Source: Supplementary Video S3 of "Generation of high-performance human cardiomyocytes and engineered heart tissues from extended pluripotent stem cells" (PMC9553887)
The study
The authors take human extended pluripotent stem cells (EPSCs), converted from ordinary embryonic or induced pluripotent stem cells, apply a cardiomyocyte differentiation protocol based on modulating Wnt signalling, and compare the resulting cells with those made from the ordinary stem cells.

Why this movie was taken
It tests the protocol on a second EPSC line, EPSH9, converted from the human embryonic stem cell line H9. EPSH9 cells were pretreated with mTeSR1 medium for 2 days, then given CHIR 99021 (2.5-7.5 µM, 48 h) from day 0 and IWR-1 (5 µM) plus IWP-2 (2.5 µM) for 48 h from day 3. The video was recorded on day 15. Single panel, labelled EPSH9-CM, the authors' name for EPSH9-derived cardiomyocytes. It appears to be a transmitted-light view; no fluorescent marker is mentioned, so grey levels report no specific molecule. The file has 150 frames; frame interval, playback speed and scale are not given.

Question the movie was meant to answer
What do the cells in this culture look like and do on day 15, and is this what would be expected of cardiomyocytes?

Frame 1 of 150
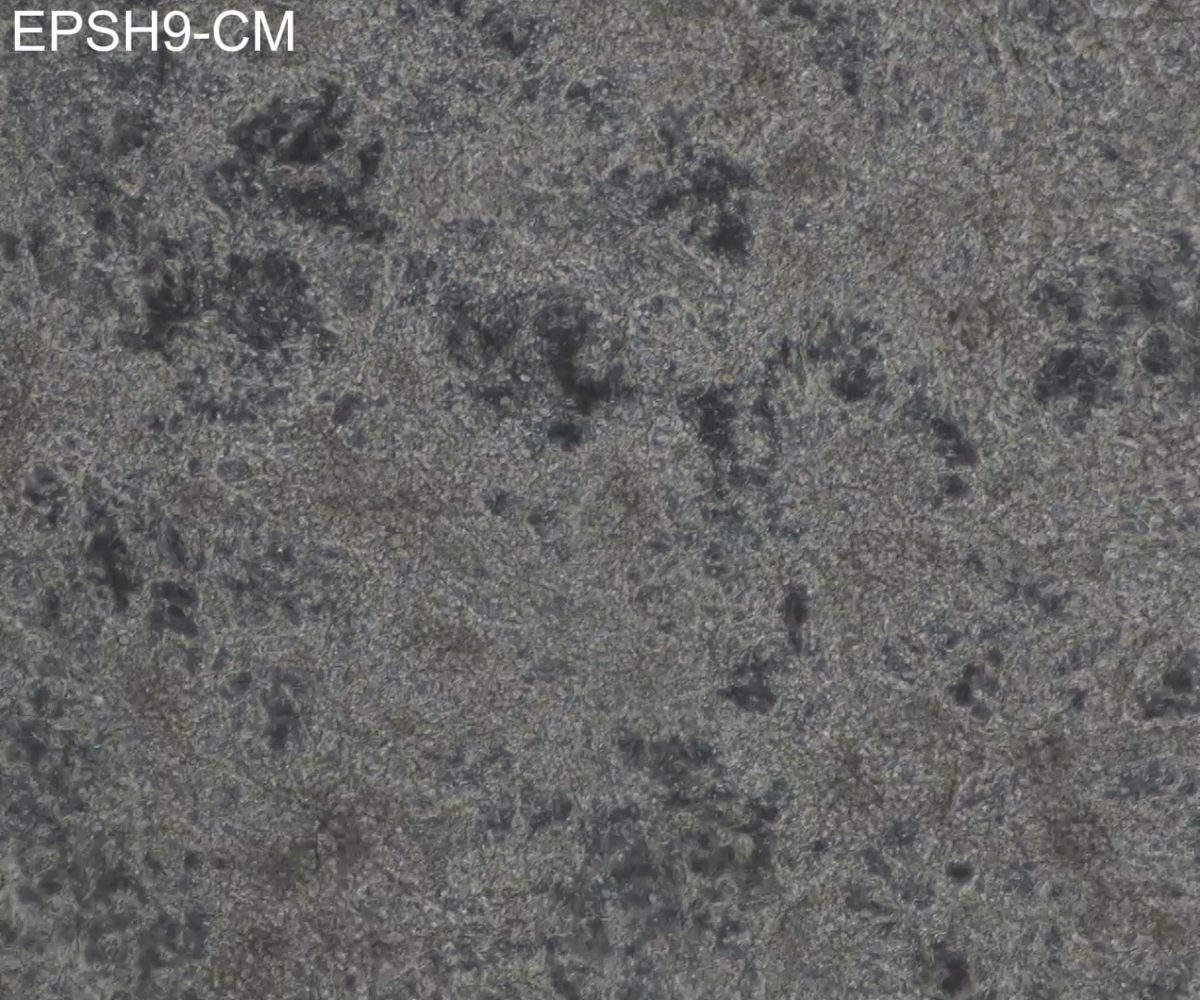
On day 15 the EPSH9 culture is a continuous, crowded cell layer with no bare substrate in view. Individual cell borders are hard to resolve, and the dark, irregular patches scattered through the layer are probably thicker clumps or dead cells lying on it; with unlabelled transmitted light they cannot be assigned to a cell type.

The mTeSR1 pretreatment probably moved the EPSCs toward a conventional primed state, from which they can respond to germ-layer signals. CHIR 99021 then inhibits GSK3, stabilising β-catenin and driving mesoderm formation. From day 3, IWR-1 stabilises Axin, promoting β-catenin destruction, and IWP-2 blocks Porcupine and so Wnt secretion; in other pluripotent lines, this switch from Wnt on to Wnt off steers mesoderm toward heart muscle.

Cardiomyocytes made this way usually beat spontaneously by about this age. Pacemaker-like depolarisation opens calcium channels, sarcoplasmic reticulum calcium release amplifies the signal, sarcomeres shorten, and gap junctions spread the excitation to neighbours. The movie therefore probes function: does the layer contract rhythmically and as one sheet, or only in isolated patches? This still frame establishes a dense, surviving culture, but neither its texture nor its label proves cardiac identity. Repeated shortening and relaxation of the tissue would be the informative evidence.

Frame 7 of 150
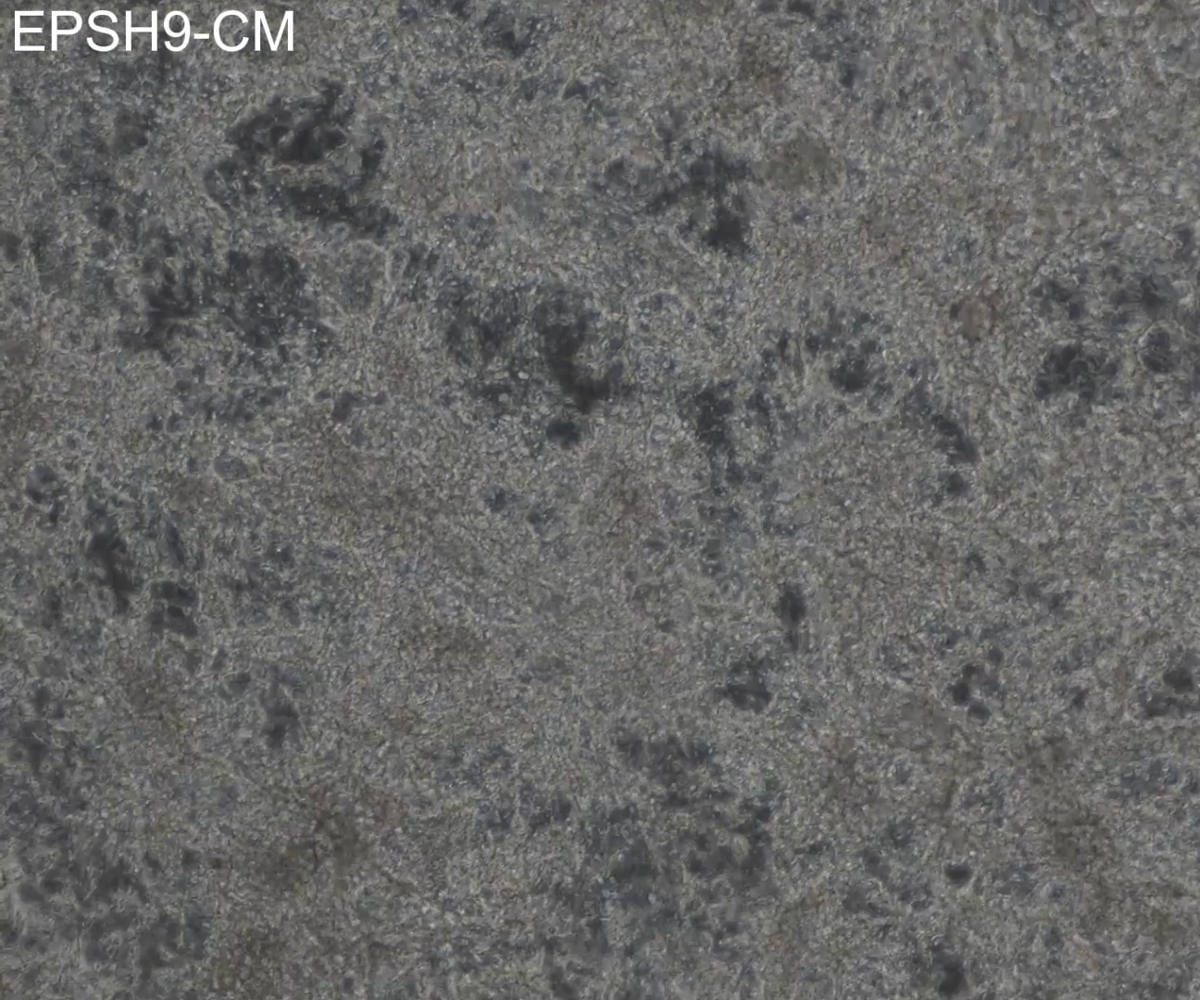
The cell layer is not at rest but is letting go of a shortening that began before the recording. Near the upper centre, the clump beside the pale streaks slides upward by about 0.6% of the field width and the dark clump above it follows. The small elongated clump slips left and slightly up. The large clumps at upper left first move a little farther toward the middle, until about frame 3, and then fall back. Because places move in different directions and turn at different times, stage drift is a poor explanation.

The tissue between these clumps is lengthening again, as it would in cardiomyocytes when calcium is pumped back into the sarcoplasmic reticulum, myosin detaches, and titin, matrix and stretched neighbours recoil. The shifts are small, and without the preceding pull in view this could also be slow settling of a strained sheet. A fresh shortening followed by the same return would separate these possibilities.

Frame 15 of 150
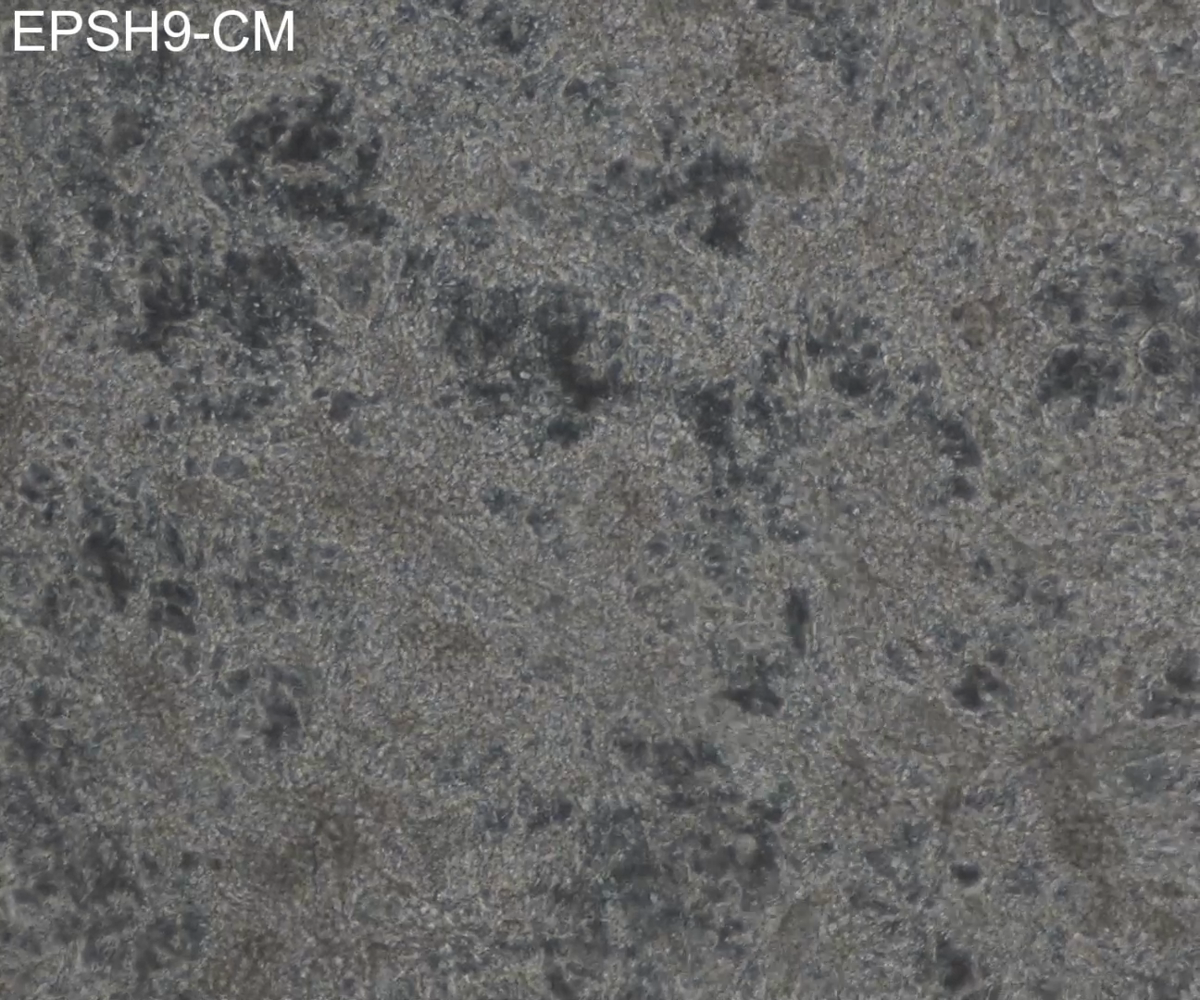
The layer is now pulling on itself in its lower right part, the first shortening seen from its start. The small elongated clump and its neighbours move toward that region, and the loose group of dark spots between them and the right edge shifts right and closes into a compact mass. A brownish patch below it becomes denser and sharper, and fine streaks appear beside it, as if tissue were gathering there and stretching its surroundings. The pull is slow at first and fast over the last few frames. The large clumps at upper left meanwhile drift the other way, to the left, until about frame 13, still relaxing while the lower right shortens; stage drift could not produce both.

Active shortening is the likeliest cause: in cardiomyocytes, a calcium rise would engage myosin with actin in the sarcomeres, and cell junctions would pass the force to neighbours, including passive cells. A focus change could sharpen texture but would not explain opposite displacements. Following the release at the start of the movie, this pull makes a repeating cycle probable, though its own relaxation has not yet been seen.

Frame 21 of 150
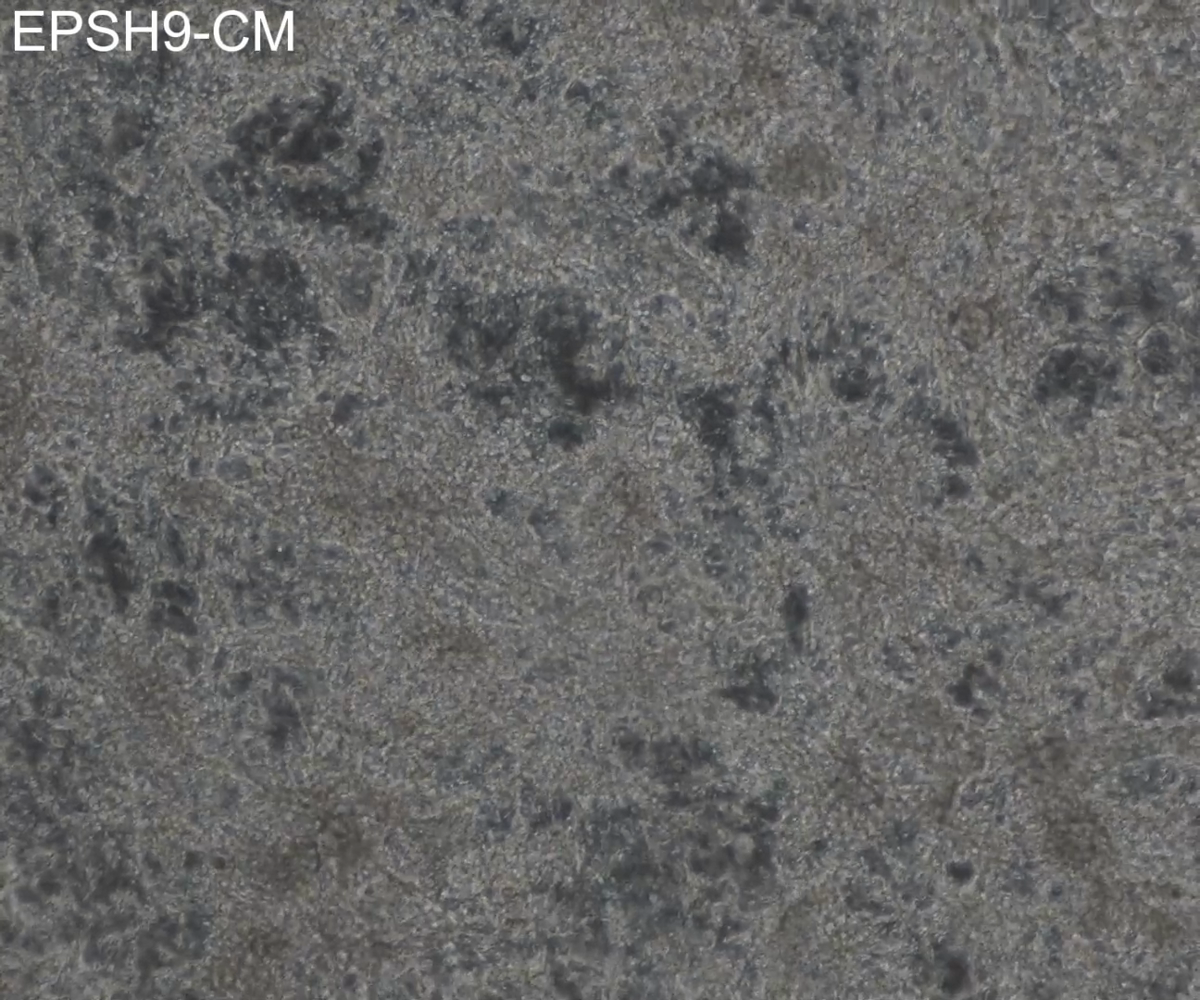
The lower right tissue is letting go while the shortening moves on to its neighbours. The dark spots left of the brownish patch loosen into a more open group, the patch turns diffuse and the streaks beside it fade. The small elongated clump goes on right for a frame, then slips back.

At the same time the clump beside the pale streaks, near the upper centre, is drawn down until about frame 18 and then turns back. The dark clump above it moves down by about 0.4% of the field width, and the large upper left clumps slide right, toward the middle, at least as far as the elongated clump slips back. The lower right shortens first, the upper centre a few frames later and the left side after that, so a contraction appears to travel across the layer.

In cardiomyocytes, gap junctions could carry excitation in this order, while behind it SERCA and sodium-calcium exchange would clear calcium and let cross-bridges detach. Tissue first stretched by the lower right pull could also spring back passively, so the cause is open. One cycle does not yet establish a rhythm.

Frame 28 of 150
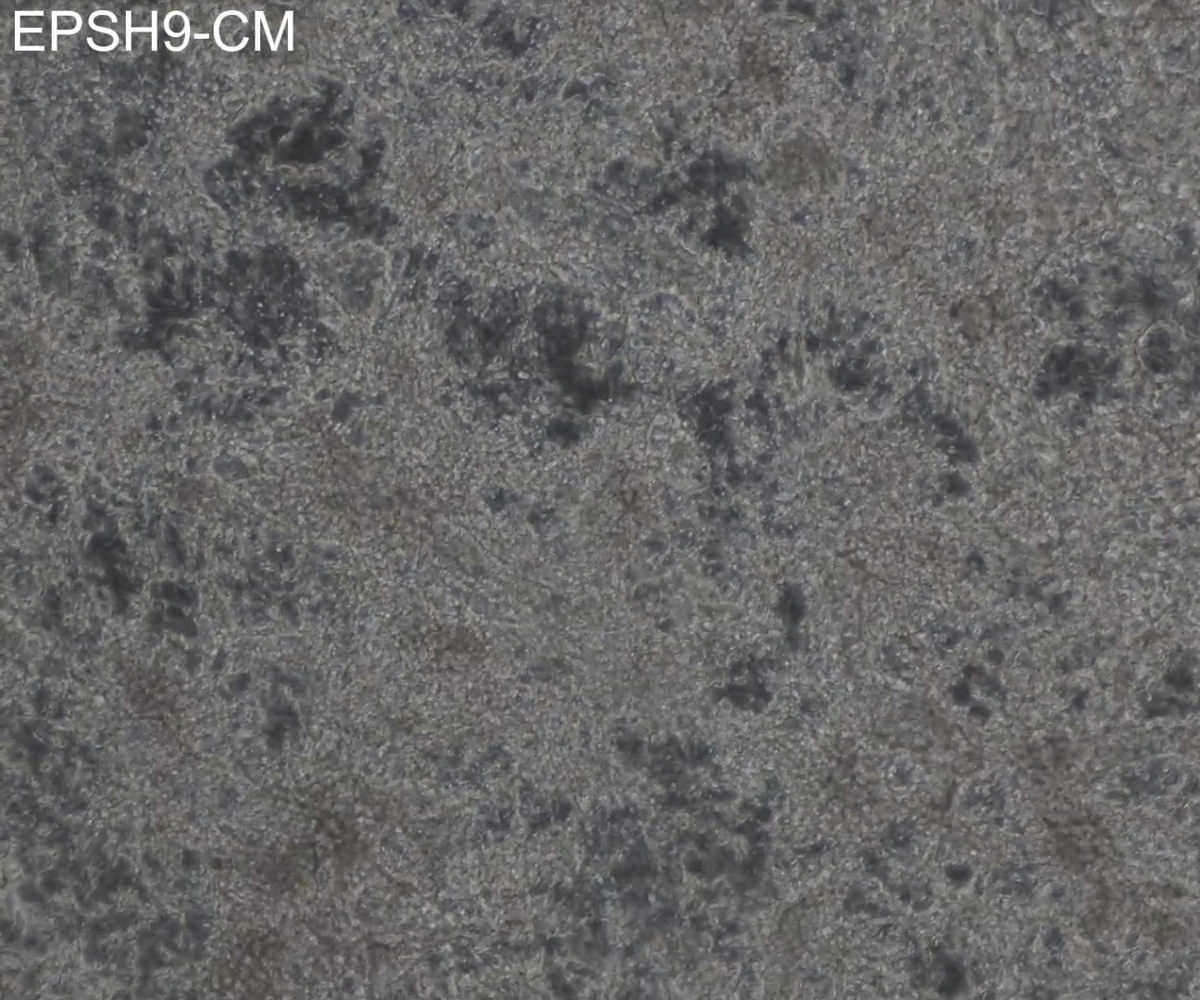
The layer is completing its first full relaxation, and the upper left is the last part to draw in before letting go. The large upper left clumps keep moving toward the middle until about frame 24, then turn back. Near the upper centre, the dark clump moves up by about 0.4% of the field width and the clump beside the pale streaks by about 0.7%, the largest movement in the field, as the streaks clear. In the lower right, the brownish patch stays diffuse, the dark spots remain separate, and the small elongated clump and its lower neighbour slip farther left and up.

The release follows the same order as the shortening, lower right to upper centre to upper left, as expected if each patch of cardiomyocytes relaxes a fixed time after it was activated, with titin, stretched neighbours and matrix supplying the recoil. A wave of passive deformation could follow the same order. No second pull has begun in the lower right, so rhythm, the feature that would best support spontaneously beating cardiomyocytes, is still untested.

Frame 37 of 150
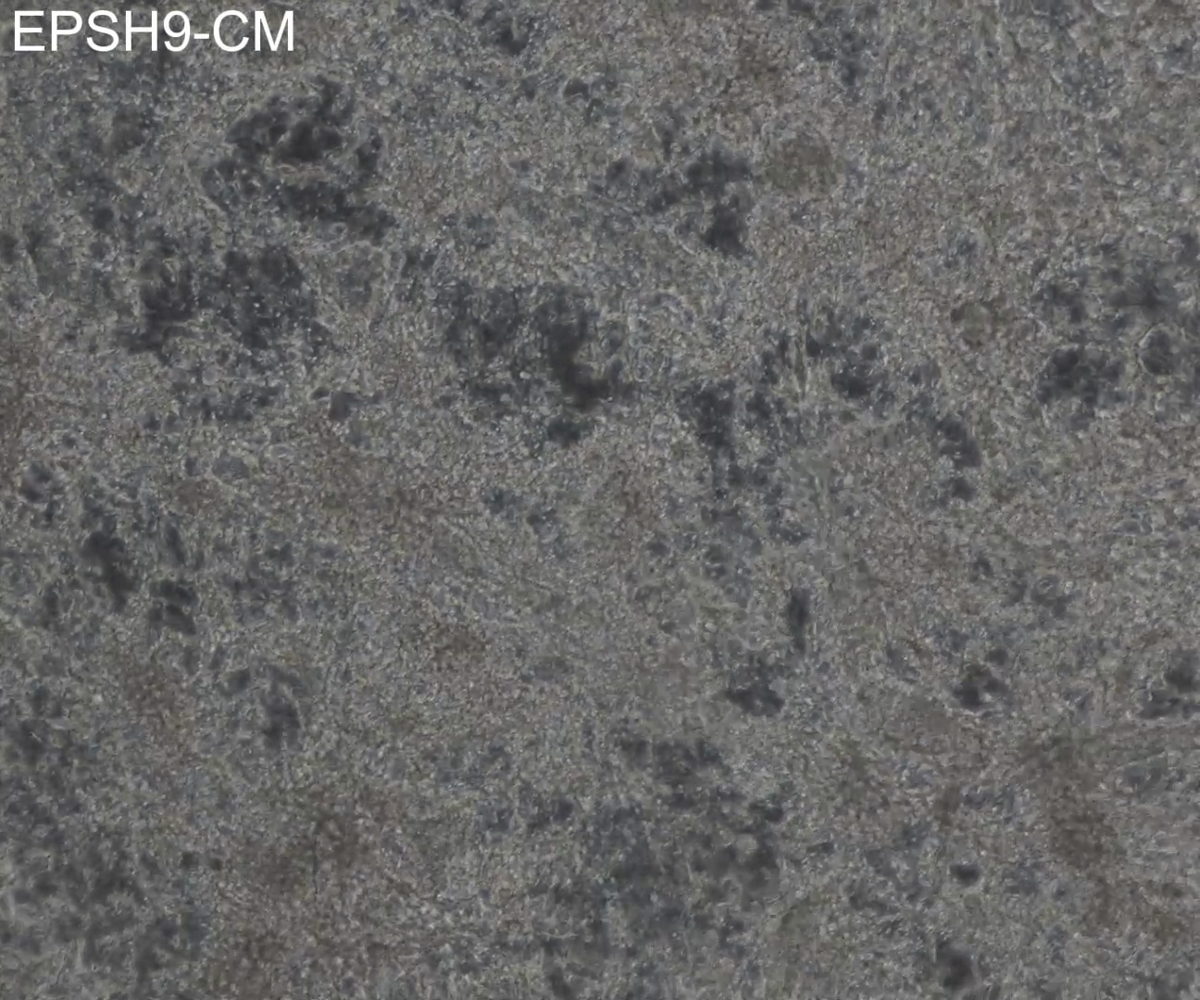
The lower right tissue is starting a second contraction in the same place as the first, so the earlier pull was not a one-off event. The dark spots drift slowly right at first and then move quickly from about frame 34, closing into a mass. The brownish patch darkens and extends upward a little ahead of them, streaks reappear between it and the right edge, and the small elongated clump and its lower neighbour are drawn right and down slightly later. The large clumps at upper left drift left until about frame 35, still finishing their own relaxation, as they did before the first pull.

The same elements moving along the same path suggest a fixed contractile group pulling on attached neighbours, which fits cardiomyocytes better than migration or random settling. The pause and fresh onset would fit pacemaker cells reaching threshold again, with calcium release re-engaging the sarcomeres, though neither voltage nor calcium is measured here. The two onsets lie about 22 frames apart. One such interval suggests a rhythm but cannot show regularity, and without a frame interval it gives no beat rate.

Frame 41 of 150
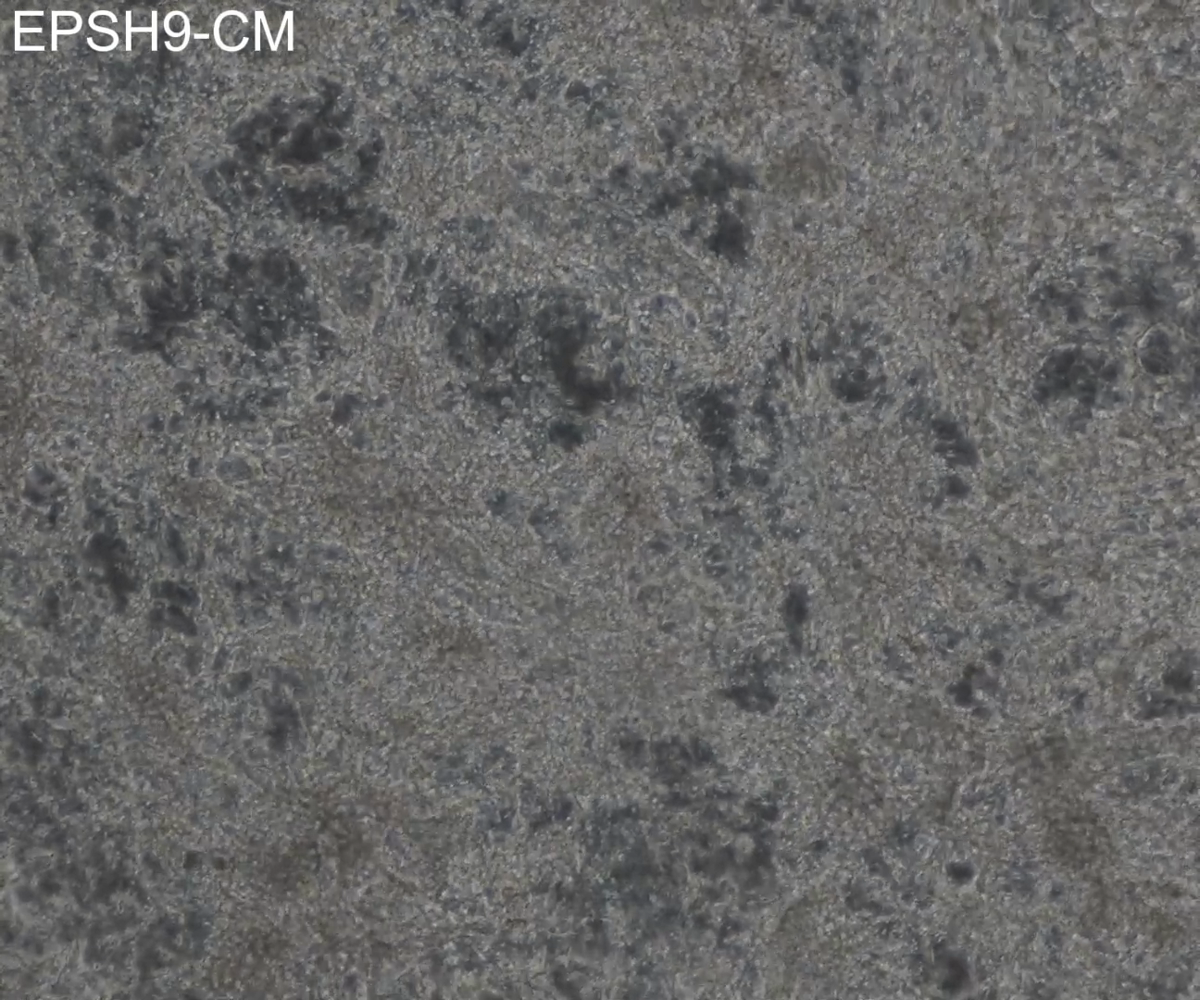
The second contraction is travelling across the layer as the first did, with the lower right already releasing. The dark spots open from the start of the interval and the streaks beside the brownish patch weaken, while the small elongated clump and its lower neighbour go on right for a frame before slipping back up and left. Recoil along the same path favours elastic, still attached tissue, as expected when cytosolic calcium falls and myosin detaches in cardiomyocytes.

The upper centre draws in as the lower right lets go. Its dark clump moves down and looks more compact, the clump beside the pale streaks is pulled down until about frame 39, and clumps to the right move left. A brownish round feature nearby fades, so tissue height may change too. The large upper left clumps move toward the middle about as far as the elongated clump slips back.

The same sequence in two beats makes chance unlikely: this layer shortens in an order, not in one patch. Conducted excitation, later pacemaker sites or elastic rebound of stretched tissue could each produce it.

